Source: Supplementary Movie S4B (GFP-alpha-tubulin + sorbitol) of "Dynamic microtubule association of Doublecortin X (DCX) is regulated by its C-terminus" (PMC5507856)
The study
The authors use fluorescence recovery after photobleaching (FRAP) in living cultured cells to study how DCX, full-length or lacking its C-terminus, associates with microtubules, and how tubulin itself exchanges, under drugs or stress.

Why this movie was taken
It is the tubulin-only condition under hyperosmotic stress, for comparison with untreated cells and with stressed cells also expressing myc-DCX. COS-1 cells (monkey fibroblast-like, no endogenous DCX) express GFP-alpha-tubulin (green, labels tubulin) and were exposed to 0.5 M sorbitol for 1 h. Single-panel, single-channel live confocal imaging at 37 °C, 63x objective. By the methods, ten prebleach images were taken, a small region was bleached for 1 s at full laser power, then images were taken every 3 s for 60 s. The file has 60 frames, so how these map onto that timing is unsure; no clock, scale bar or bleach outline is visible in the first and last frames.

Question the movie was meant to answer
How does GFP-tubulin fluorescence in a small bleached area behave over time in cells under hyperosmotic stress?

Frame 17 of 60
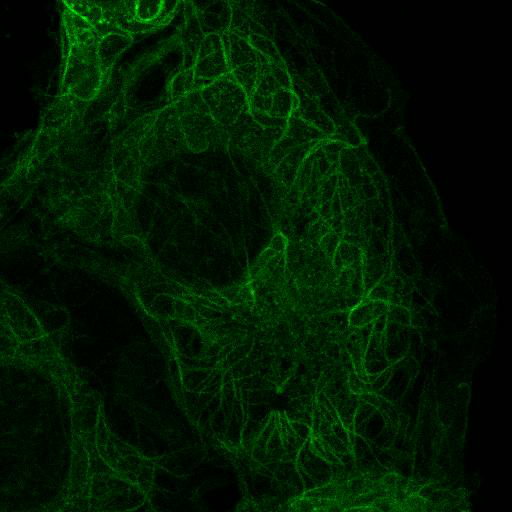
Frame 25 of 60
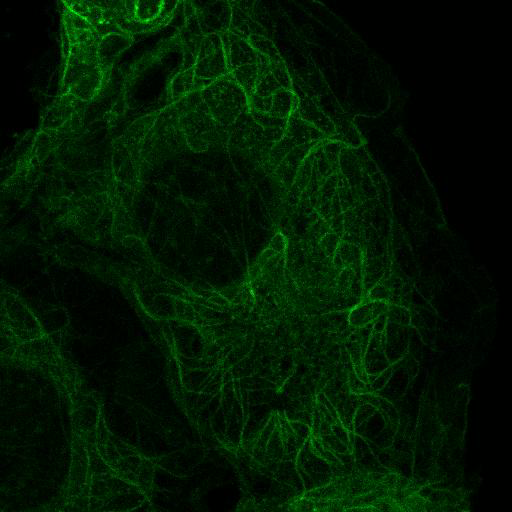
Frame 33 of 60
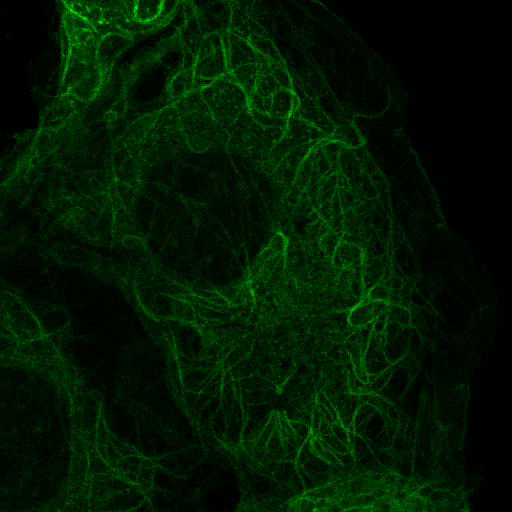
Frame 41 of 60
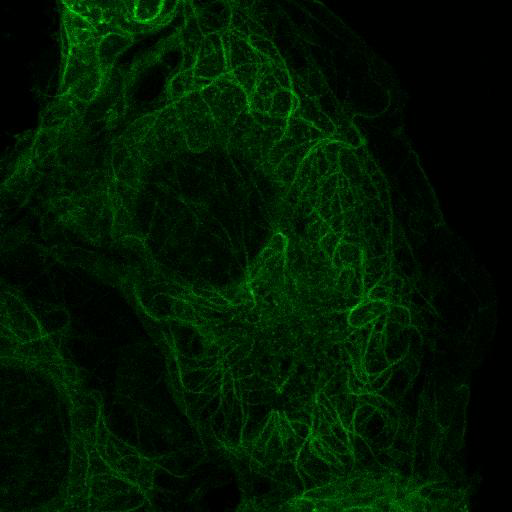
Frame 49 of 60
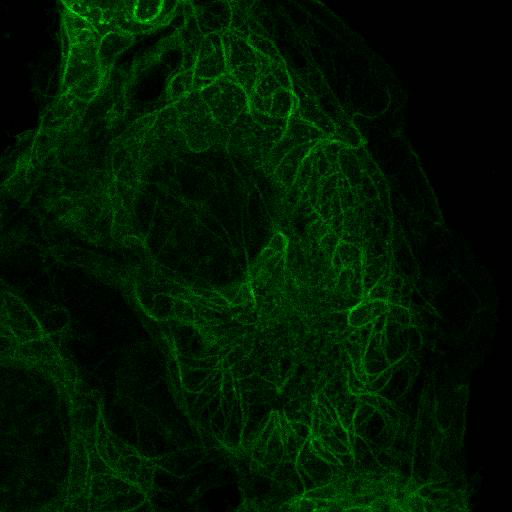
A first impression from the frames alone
Haze refills over tens of frames, hundreds of times slower than free dimer diffusion would allow. Seen: the patch rises from about 6% to about 30% without strands, with half of the rise taking about 13 frames, and the middle lags the flanks. Inference: for a patch about 2 µm wide (no scale bar) and 1.2 to 3 s per frame, a simple diffusion estimate gives roughly 0.01 µm²/s. Simple thickening of the cytoplasm seems unlikely to account for such a large slowdown alone. Repeated binding to microtubules, large tubulin assemblies or drifting out-of-focus polymer could. The flank-first filling favours transport from the sides over GFP recovering in place.

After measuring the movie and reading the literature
Slow tubulin haze refill resembles local exchange
In one sorbitol-stressed cell, the faint tubulin glow in a laser-bleached patch returns slowly without its bright strands, and it returns more as local exchange would than by creeping in from the sides; the paper already plots this slow recovery, and the cause is untested.

The mechanism cannot be settled from these files: bleach size was not varied, and there is no z-stack or fixed-cell control. What follows rests on one bleach in one cell, with four other GFP-tubulin movies for comparison.

Seen: the bleached gap fills with haze, not strands. Its core rises from 3.7% to 27.7% of prebleach brightness, while strand pixels once 62.5 counts above their neighbours end only 2.9 above them. The gap ends close to the haze on its left, so haze recovers nearly fully and strands hardly at all. Half-times are roughly 10-20 frames, depending on the fit.

The reader took this as slow sideways spreading. The centre is indeed dimmer than the inner flanks, but already in the first image, and its extra half-time, 2.4 frames, has an interval of -4.1 to 9.2. Fitted against distance from the box edge, pure diffusion is three times worse than uniform local exchange, and the same code identified synthetic diffusion and synthetic exchange correctly. Exchange also beats pure diffusion in 4 of 4 other movies, but by less than twofold.

Not everything agrees. The deficit outside the box stalls at 0.57-0.60 for several frames while the inside refills, as some outward spread would give. In 2 of the 4 other movies a mixture with some diffusion fits best, and in one the mixed fit did not converge. The exchange fit here needs a ceiling 14% above the flank haze. So diffusion alone with one coefficient is disfavoured; a lateral contribution is not excluded. The quoted 0.01 square micrometres per second assumes pure diffusion and is not a measured mobility.

The likeliest reading, about one in two, is ordinary: haze made largely of unresolved or out-of-focus microtubules that exchange subunits with a faster pool. This is inferred. The fill has a stable fine texture like the flanks, but compression and organelles also give fixed texture. Supply from above and below the plane would look the same. GFP reversal may add to the first-frame step but should have restored strands too.

The slow phase occurs in 4 of 4 other GFP-tubulin movies, untreated ones included, so its existence is not peculiar to sorbitol. The paper plots slow, partial recovery for this condition and shows this gap in its zoom panel.

One weak lead remains: the first post-bleach image holds 9% of haze here against 43-49% in the two untreated movies. The two sorbitol movies with DCX start near a third, so it holds in 1 of 3 sorbitol movies, and bleach dose was not matched.

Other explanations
1) Slow lateral effective diffusion (large assemblies or repeated binding) as main cause: about 15%. For: early edge-to-centre gradient and a depleted rim on the left, outside-deficit plateau, centre slowest in point estimates, mixed fits in 2 of 4 other movies. Against: threefold worse fit here, with a working positive control; lag interval includes zero.
2) Supply from above/below the plane or moving out-of-focus polymer: about 20%. For: would look in-place; 0.9 NA optics. Against: lateral drift only 0.7 px, flank texture stable. No z-stack, so not excluded.
3) Reversible GFP photobleaching as main cause: about 10%; it may add to the first-frame step (2.8 to 6.3 counts; similar steps elsewhere). Against: strands would revert too, but only 2.9 of 62.5 counts return. PMC4169462 (opened) says it acts over seconds. No fixed-cell control.
4) Other or mixed causes: about 5%. Fade of about 5% was corrected; clipping at black level (1.0) may lower the first-frame value.
5) Cytoplasmic thickening alone: PMC10363123 (opened) measured a fivefold eGFP slowdown, so the reader is right that it could not explain several hundred fold; but no such slowdown has been shown here.

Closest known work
Nearest: PMC5507856 (source, opened): same cell, same slow partial recovery, plotted. Left over: strands and haze recover differently, and one-D diffusion fits worse than exchange, in one cell; an analysis detail, not a new phenomenon.
PMC3610906 (opened): cites 200 s average half-time for fluorescent tubulin on interphase microtubules and says box recovery mixes soluble diffusion and turnover; no osmotic stress; haze here appears faster, which counts mildly against simple average microtubule turnover.
PMC10363123 (opened): hyperosmotic stress slows eGFP fivefold by FCS in N2a cells; different protein and NaCl.
PMC4169462 (opened): GFP photoswitching gives false fast FRAP phases.
PMC8783414 (opened for keywords only): Chlamydomonas, hyperosmotic microtubule disassembly; no matching FRAP passage found.
Memory only, not found by search: reports of hyperosmotic slowing of microtubule growth; a lead, not a test.

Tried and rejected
A horizontal-profile diffusion fit returned no output and was replaced by a Gaussian-spread fit. A first distance fit gave NaN in two movies because the box was smaller than the bins; fixed in a check. Mixed fit for sorbitol + DCX WT did not converge. Bootstrap for centre lag: not significant. Regression on the strand pattern for GFP reversal: small slope. Nocodazole movie meant as a fast-diffusion control: box not found, so there is no biological fast-diffusion control, only synthetic ones. First texture test was contaminated by box edges and repeated with a quadratic detrend.

